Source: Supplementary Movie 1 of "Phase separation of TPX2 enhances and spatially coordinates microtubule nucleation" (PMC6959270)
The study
The authors work with purified Xenopus laevis TPX2, made in E. coli, and with Xenopus egg cytosol. They ask how TPX2 and tubulin interact and how this relates to microtubule nucleation.

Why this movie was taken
It is part of the basic in vitro characterisation of TPX2. There are no cells. GFP-tagged TPX2 (green; brightness reports where the protein is) is kept in high-salt buffer (0.5 M KCl in the standard assay). For live observation, a no-salt buffer sits in a coverslip-bottomed well, the microscope is focused and recording is started, then concentrated protein is added directly into the well, giving 0.1 M salt. No crowding agents are used. Single panel, one channel; the related still image is epifluorescence at 1 µM final TPX2, but the movie's own concentration is not stated. The printed clock is minutes:seconds, with 00:00 defined as protein addition; usable frames run from 00:08 to 04:59, about 1 s apart. Scale bar 2 µm.

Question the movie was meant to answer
How is GFP-TPX2 distributed near the coverslip after the salt is lowered, and how does anything that appears behave over time?

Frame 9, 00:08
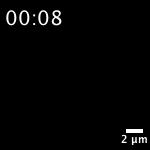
TPX2 is a spindle assembly factor that, in cells and egg extract, is released from importins by Ran-GTP, binds microtubules, activates Aurora A and helps augmin and the γ-tubulin ring complex nucleate new microtubules as branches from existing ones. From other work, its N-terminal half is largely disordered, its C-terminal half is mostly α-helical, and the chain is rich in charged residues. Here the protein is isolated: GFP-TPX2 in buffer, with no cells or crowding agent and no tubulin mentioned. At 0.5 M KCl, ions screen attractions between TPX2 molecules and should keep them soluble. Dropping to 0.1 M, closer to physiological ionic strength, strengthens electrostatic contacts, so the experiment tests whether TPX2 stays dispersed or self-associates. Liquid droplets should be round, fuse and relax; solid aggregates should stay irregular; protein simply sticking to glass should form a film or fixed spots.

Eight seconds after addition, TPX2 has formed no detectable assemblies at the coverslip, since the field is uniformly dark. That does not mean the protein is absent or unassembled: dispersed GFP-TPX2 may fall below the display threshold, the added protein may still be mixing, or assemblies may be too small or too far above the focal plane to register.

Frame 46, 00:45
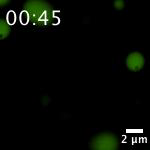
TPX2 has condensed out of solution into protein-rich droplets. The first assemblies appear near the coverslip at 00:16 and 00:17, as many faint bodies of about 0.5–1.3 µm. By 00:24 only a few remain in view, the sharpest about 1.4 µm across, and by 00:45 they include a sharply focused droplet about 2 µm across and larger, blurred ones. Without crowders, TPX2's own attractions, no longer screened by 0.5 M salt, probably suffice for this demixing. The round outlines favour surface-tension-driven liquid over irregular aggregates, but without a clear fusion and relaxation, fluidity remains unproven.

The droplets change position between views, so they are still suspended, carried by flow and diffusion, rather than forming a film on the glass. The shift from many small to few large droplets therefore cannot be read as growth of individual droplets: coalescence higher in the well, followed by settling of larger, denser droplets, could contribute. A small dark spot stays put while different droplets pass over it at 00:28 and 00:45, so it is a speck on the glass or in the light path, not trapped dilute phase.

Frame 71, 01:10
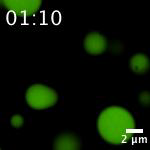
TPX2 droplets are now collecting near the coverslip, and they are starting to behave like liquid. The largest was slightly oval as it drifted in, with an aspect ratio of about 1.15–1.2 until 00:56, then became nearly round as it sharpened at 00:57–00:58, and has since held its place while reaching about 4.4 µm across. It has probably settled on the glass, and the rounding fits surface tension, although a tilt, passing shear or changing focus could also explain it.

The first probable fusion produces the egg-shaped body, about 3.6 by 2.9 µm. Two unequal lobes lie side by side at 01:07, a brighter one against a dimmer one; the brightness step between them fades and they share a single smooth outline by 01:10. That sequence favours coalescence over simple overlap, but only relaxation toward a sphere would establish it.

Not all the size gain is growth: two smaller droplets blur in place as the large one sharpens, so the focal plane may be rising toward its equator.

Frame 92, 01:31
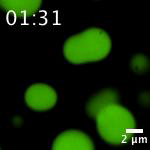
TPX2 droplets are now visibly coalescing, the strongest evidence so far that they are liquid. Two droplets sit side by side from 01:11 with centres about 2.6 µm apart, draw slightly closer by 01:16 and share one continuous outline by 01:17. Protein then flows into the neck, widening it from about 2.7 to 3.4 µm by 01:31. Surface tension is the likely driver, because filling the concave waist reduces interface. The body nevertheless stays about 5.7 µm long, so this fluid is probably viscous, or adhesion to the glass is pinning its ends.

The egg-shaped droplet has become a more symmetric ellipse, its aspect ratio falling from about 1.27 to 1.19, which strengthens the case for fusion there. A blurred, elongated body arriving between 01:22 and 01:24 overlaps the largest droplet but probably still lies above it. Small droplets keep fading in place while larger ones sharpen, again suggesting a rising focal plane, although dissolution is possible.

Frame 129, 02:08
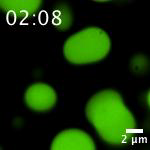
TPX2 droplets are undergoing another coalescence, which strengthens the case for a liquid phase. The blurred body beside the largest droplet sharpens and brightens steadily, the rim between them fades until it is gone by about 02:00, and the waist opens from about 3.4 µm at 01:39 to 4.3 µm at 02:08, in a body nearly 7 µm long. It probably settled alongside and joined the droplet. Overlap alone would not explain the smooth neck, although part of the widening reflects the newcomer coming into focus, and defocus hides exactly when they touched.

The earlier fused pair has almost lost its waist, now about 3.7 µm wide, and is rounding mainly by widening: its length falls only from about 5.8 to 5.65 µm in 37 s. The neck filled quickly and the ends pull in slowly, as expected if this fluid is viscous, adheres to glass, or both; shape alone cannot separate these. The egg-shaped droplet is also rounder, its aspect ratio near 1.13.

More TPX2 is still arriving. A blurred droplet appears near the fused pair after 02:00. At 02:08 a faint small droplet appears beside the egg-shaped one, which brightens by nearly a tenth within the same second; no such step occurs in the other large droplets, so some dense phase probably landed on it from above.

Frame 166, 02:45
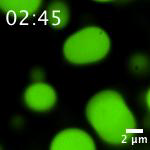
The coalesced TPX2 droplets are still rounding, but more slowly, and they do it by filling their flanks rather than pulling in their ends. In the larger, newer merger, protein has filled the remaining notch and left an almost straight flank, the waist widening from about 4.3 to 4.6 µm by 02:45 while the body is still about 7 µm long. The older fused pair also broadens slightly at constant length, so the excess of length over width falls from about 1.66 to 1.52 µm. The egg-shaped droplet goes on rounding, its aspect ratio falling from about 1.13 to 1.10.

This slow relaxation with nearly fixed ends fits a viscous fluid whose base is held by the glass. Gradual stiffening would also slow it, and the outlines alone cannot decide.

The faint droplet beside the egg-shaped one brightens in place until their edges meet, probably while settling, though there is no neck yet. The small droplet on the other side is no longer fading; it broadens and brightens slightly, which argues against dissolution. The general brightening of the large droplets could reflect added protein or thicker droplets, but also changing focus.

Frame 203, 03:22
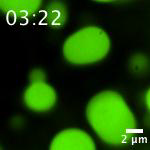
TPX2's merged bodies are still creeping toward rounder shapes, while a new contact forms at the egg-shaped droplet. The larger body's waist widens by only about 0.15 µm in these 37 s, to 4.7 µm, and the older pair's excess length falls slightly, to about 1.46 µm. Their ends hardly move. The edge of a neighbouring round droplet stays where it was, so the flank bulging is real flow rather than a focus effect. Viscous flow over an adherent base explains this well; stiffening with age is also possible.

The small neighbour brightened by about 70% and spread from about 1.5 to 1.8 µm. Most of the rise came in about ten seconds, from 02:57 to 03:07. Other faint droplets brightened by only about a quarter or less, so a shared change of focus or light explains little of it. From about 03:01 the egg-shaped droplet's facing edge begins to bulge toward the neighbour, so a bridge may have opened then. Laplace pressure should drive protein from the smaller droplet to the larger, so the neighbour's brightening more likely means that it is settling, or being lifted and thickened at the bridge, than that it is filling from its partner. The remaining brightness step and notch mean that fusion is probable but not confirmed.

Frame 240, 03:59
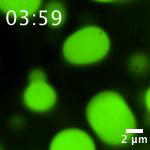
TPX2's egg-shaped droplet now appears to be fusing with its small neighbour, which would mean the dense phase can still flow almost four minutes after the salt drop. The notches where they meet fill gradually: the narrowest part widens from about 1.8 to 2.0 µm, mostly before 03:40, and by 03:59 the larger droplet's shoulders slope up into the neighbour, making the pair pear-shaped. Such local reshaping is hard to explain by overlap alone and is probably a capillary neck. The neighbour nevertheless stays at just over half its partner's brightness and has not visibly shrunk, so it has not been absorbed. Its dimness need not mean a gap, because other small droplets held on the glass also look dim, probably because they lie below the focal plane.

The two older merged bodies still change, though very slowly: the larger one's waist gains another tenth of a micrometre and the older pair's excess length falls to about 1.4 µm. Continued rounding together with the new neck makes complete early gelation less likely; a viscous fluid held at its base fits better, although older droplets could have stiffened partly. The faint background haze has risen slightly, perhaps from out-of-focus protein higher in the well, but it does not establish growth.

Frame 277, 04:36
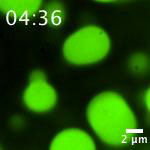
TPX2's small pair continues to merge, but very slowly. The larger droplet's shoulders now rise more steeply into its neighbour and the neck has widened from about 2.0 to 2.2 µm, which strengthens the case for a real neck over simple overlap. The neighbour is still dimmer and has hardly shrunk, so little protein has visibly drained from it.

This pace is informative. The first side-by-side pair widened its neck within about 14 s, and for a simple viscous liquid, smaller droplets should fuse faster, yet this pair is still reshaping about 90 s after its edges began to bulge together. The dense phase may have stiffened with age; adhesion to glass or a contact lying partly outside the focal plane could also slow it.

The older merged bodies are close to their final shapes. The larger one fills its flanks by less than another tenth of a micrometre and one end draws in by about as much, while the older pair shows no measurable rounding and remains clearly elongated. No new droplet clearly settles here, so delivery from above has probably slowed, leaving a largely static adherent population.

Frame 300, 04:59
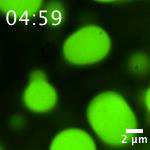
TPX2's dense phase did not visibly change over these last 23 s. The two older merged bodies keep their outlines, and the small pair stays pear-shaped, with its neighbour still dimmer and no clear draining or neck widening. The late contact is therefore nearly stalled, so "continues to merge" cannot be extended to this interval. Adhesion to the glass, stiffening with age, or a neighbour lying partly outside the focal plane remain possible, and the movie cannot separate them.

The small faint droplets also persist beside much larger ones and have not dimmed, which weakens the idea that they were dissolving. Coarsening in this movie thus came mainly from settling and coalescence, with no visible Ostwald ripening.

Overall, lowering salt let GFP-TPX2 condense within about 20 s, without crowders. The early neck filling and the slow rounding that followed for more than two minutes support a liquid-like state, but the merged bodies settle into shapes that are still elongated, which leaves their later fluidity open; photobleaching recovery would test whether TPX2 still exchanges.

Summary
Lowering the salt from 0.5 to 0.1 M probably unmasks electrostatic attractions between TPX2 molecules, and the protein demixes into dense droplets without crowders, tubulin or cells. No assemblies were detectable at 00:08. Many faint bodies of about 1 µm or less appeared at 00:16–00:17, and fewer, larger droplets about 2 µm wide were present by 00:45. These drifted at first, then collected near the coverslip as larger ones arrived, probably by settling. Droplets coalesced: two lobes became one egg-shaped body between 01:07 and 01:10, a side-by-side pair joined at 01:17 and widened its neck from about 2.7 to 3.4 µm by 01:31, and the largest droplet merged with a newcomer between about 01:39 and 02:08. Necks filled within tens of seconds. The merged bodies then rounded ever more slowly, mainly by filling their flanks while their ends hardly moved, and were nearly static but still elongated by 04:36–04:59. A later contact, beside the egg-shaped droplet, began to bulge at about 03:01, was pear-shaped by 03:59 and had nearly stalled by 04:59. Surface tension probably drove the flow. Viscosity, adhesion to the glass, stiffening with age, or a combination could explain the slow and incomplete relaxation.

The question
After the salt is lowered, GFP-TPX2 concentrates in smooth, micrometre-sized droplets rather than remaining evenly dispersed or forming a uniform surface film. The contrast between 00:08 and 01:10 shows this clearly. The droplets enlarge by arrival and coalescence, as 01:10 to 02:08 shows, then round slowly through 03:59 and become nearly static by 04:59. Distribution is therefore answered clearly, and behaviour over time partly. Neck filling and slow rounding support a liquid-like state, but neither elongated merger became a full sphere and no molecular exchange was measured, so lasting fluidity is unproven. With one concentration, one field and no tubulin, the movie cannot give a phase boundary or connect condensation to nucleation.

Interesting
First, rounding slows and stops short. In the pair that joined at 01:17, the excess of length over width decays with a time constant of about 50 s, but toward about 1.4 µm rather than zero, and the late, smaller contact stalls although smaller droplets should fuse faster. TPX2 condensates may harden within minutes. I have low to moderate confidence, because glass adhesion or an out-of-plane contact could mimic this. Fusing droplets of different ages with optical tweezers, away from glass, and measuring photobleaching recovery would test it.

Second, the large droplets brighten steadily from 01:10 to 04:59 while the merged outlines become nearly fixed. TPX2 may be entering or packing more densely, or the droplets may be thickening. Confidence is low, since faint droplets and the background haze brighten too and focus also changes. Calibrated confocal stacks at constant exposure would separate these.

Third, small faint droplets persist beside large ones through 04:59 and do not dim in the second half. Ripening through the dilute phase may be slow because little TPX2 remains dissolved or little leaves the droplets. Confidence is low over five minutes. Tracking whole-droplet volumes for longer and measuring the dilute-phase concentration would test it.

